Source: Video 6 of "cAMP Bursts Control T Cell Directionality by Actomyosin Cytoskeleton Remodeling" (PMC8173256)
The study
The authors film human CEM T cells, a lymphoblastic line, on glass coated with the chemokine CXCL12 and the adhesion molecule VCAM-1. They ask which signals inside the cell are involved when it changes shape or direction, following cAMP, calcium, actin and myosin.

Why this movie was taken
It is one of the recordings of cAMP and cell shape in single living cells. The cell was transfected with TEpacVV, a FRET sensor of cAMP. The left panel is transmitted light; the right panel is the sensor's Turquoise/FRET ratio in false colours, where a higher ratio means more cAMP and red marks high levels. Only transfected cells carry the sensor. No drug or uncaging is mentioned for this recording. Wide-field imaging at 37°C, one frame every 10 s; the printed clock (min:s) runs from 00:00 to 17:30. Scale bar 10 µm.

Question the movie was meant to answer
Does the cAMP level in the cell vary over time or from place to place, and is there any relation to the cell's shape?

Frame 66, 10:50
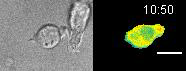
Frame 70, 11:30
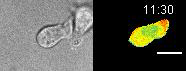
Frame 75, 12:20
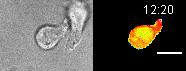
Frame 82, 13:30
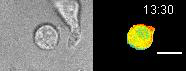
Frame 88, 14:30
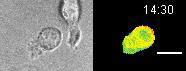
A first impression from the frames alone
The high-cAMP zone moves with the front, starts behind the margin and can follow protrusion. Seen: cAMP is higher in the original-side front at 04:30 and 08:00, in the reversed front at 11:30, and again in the returned front at 15:00-15:10. At 14:30 the growing lobe is lower than the body, and a few frames later a high zone appears a few micrometres behind its margin. At 04:00 a similar band lies behind a low margin. Inference: a maturing front, perhaps its adhesive lamella base, may switch on local cyclase activity or lose phosphodiesterase activity, and so create the signal that later ends it. Thin-edge ratio noise and movement between channel exposures could contribute. The deep band inside the lobe is harder to explain that way.

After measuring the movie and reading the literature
CAMP follows the front; its band mostly artefact
In one T cell that repeatedly stretches and shrinks, cAMP rises in whichever lobe is leading, during or at the end of its growth, as the authors already reported, while the apparent start a few micrometres behind the edge is largely what a small misalignment of the two colour channels would produce.

First, what could not be tested: no control sensor, no simultaneous channels and no adhesion marker exist here, so the proposed cause is untested and depth within the lobe rests on an empirical correction.

A T cell that fails to crawl pushes out a lobe, pulls it back, rounds up and repeats. The first reader saw high cAMP travel with the leading lobe, lag protrusion and start a few micrometres behind the margin.

The first part holds in 5 of 5 lobes of this one cell, four left and one reversed right: lobe minus body rises to between +0.04 and +0.07. No fixed optical bias makes both sides rise. The lag is clean in 2 of 5 lobes; the returned lobe grew from 3.7 to 9.0 µm while its difference went from -0.01 to +0.04. The reversed lobe was never clearly below the body, and the first lobe's onset is poorly covered. Whole-cell signal leads rounding by 50-60 s.

The third part is not established. Down-left rims read low and up-right rims high whatever the cell does, -0.09 and +0.08 against an oscillation of about 0.23; direction alone explains 60% of rim variation, and near-round frames show it. Slightly misaligned channels would give this. In raw data the tip is lower than the zone behind it in 4 of 4 left lobes and higher in the one right lobe; after correction the left differences become 0.00 to +0.02 and the right -0.003. The low lobe at 14:30 shrinks from -0.03 to -0.01. Against this reading: in protruding frames the inner zone stays higher in 3 of 5 lobes, sizeably only in lobe 2 (-0.025, 5 of 6 frames); the low front at 04:00 persists; and a simulated shift reproduced neither that nor the patch at 15:00. Motion between exposures adds only about 0.01.

Movie 5's second burst and Movie 7 start at the tip before and after correction: Movie 5's tip goes from 0.28 to 0.48 between frames 79 and 82, Movie 7's from 0.22 to 0.48 between frames 8 and 12. Movie 5's first burst rises nearly together at both ends. None starts behind the margin.

The source paper already reports the main result: Fig 3D-E is this movie's kymograph with the reversed lobe, and Fig 3F gives front/back ratios of 1.05 in elongation and 1.38 in retraction. It suggests membrane stretch as trigger and places adhesion mainly at the back of migrating cells. What remains is a caution: depth profiles from this movie need aligned channels.

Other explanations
1. Movement between sequential exposures. Visible, Turquoise and FRET images are taken separately. Detected but small: -0.12 index per µm/s (95% -0.22 to -0.02), about 0.01 at 0.1 µm/s, adding 0.2% of variance. Sign fits low protruding, high retracting edges, so it adds to the early-low look; too small for a lobe-wide 0.05-0.1. About 10% as main cause.
2. Thin-edge noise or background error (PMC8418531). Predicts one sign on all thin edges; here opposite rims have opposite signs. May contribute at tips. About 10%.
3. Real inner start, as in the first reader's adhesive lamella base. For: lobe 2 while protruding, patch at f91-92. Against: no consistent band in 5 lobes, tip-first rise in Movies 5 and 7, and traction data placing adhesion mainly at the back of migrating cells. Untested as mechanism. About 5-10%.
4. Membrane stretch or tension as trigger, the authors' suggestion. Fits a rise late in protrusion; untested. About 30-40% as biological trigger.
5. Surface-to-volume: membrane production raises cAMP sooner in a thin lobe. Fits any side; untested here. About 30-40%.

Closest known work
PMC8173256 (source, opened): same cell; front-first cAMP in elongation/retraction cycles, reversed lobe included. Left as new: only where inside the lobe the rise starts, and that is not established here. PMC3197526 (opened by passages): PKA activity at the leading edge of migrating SKOV-3 cells with a membrane sensor; kinase activity, another cell type, no lobe-onset timing. PMC8418531 (opened by passages): edge artefacts in ratio imaging, channels aligned with beads; bears on the artefact. PMC6953054 and PMC8095186 (not opened, abstract openings only): EPAC1/PDE1C at leading-edge protrusions of smooth muscle cells. McKenzie 2020, cited by the source for tension, was not found in the search and not read.

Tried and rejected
Flat-lobe shift simulation: best 0.2 px, reproduces the rim dipole roughly, fits poorly at depth; not used as the deciding test. All-frame depth correction to 3.2 µm: dropped because it absorbs real lobe gradients; replaced by near-round frames to 1.6 µm. Motion regression: real but small. Movie 7 first judged by eye, then measured: tip 0.22 to 0.48 corrected at f8-12. Before its rise the corrected tip is slightly low (0.13 against 0.17), perhaps over-correction, perhaps a low young front; it is not a band. The other six movies show transmitted light, actin, myosin or uncaging according to the supplement and were not opened.

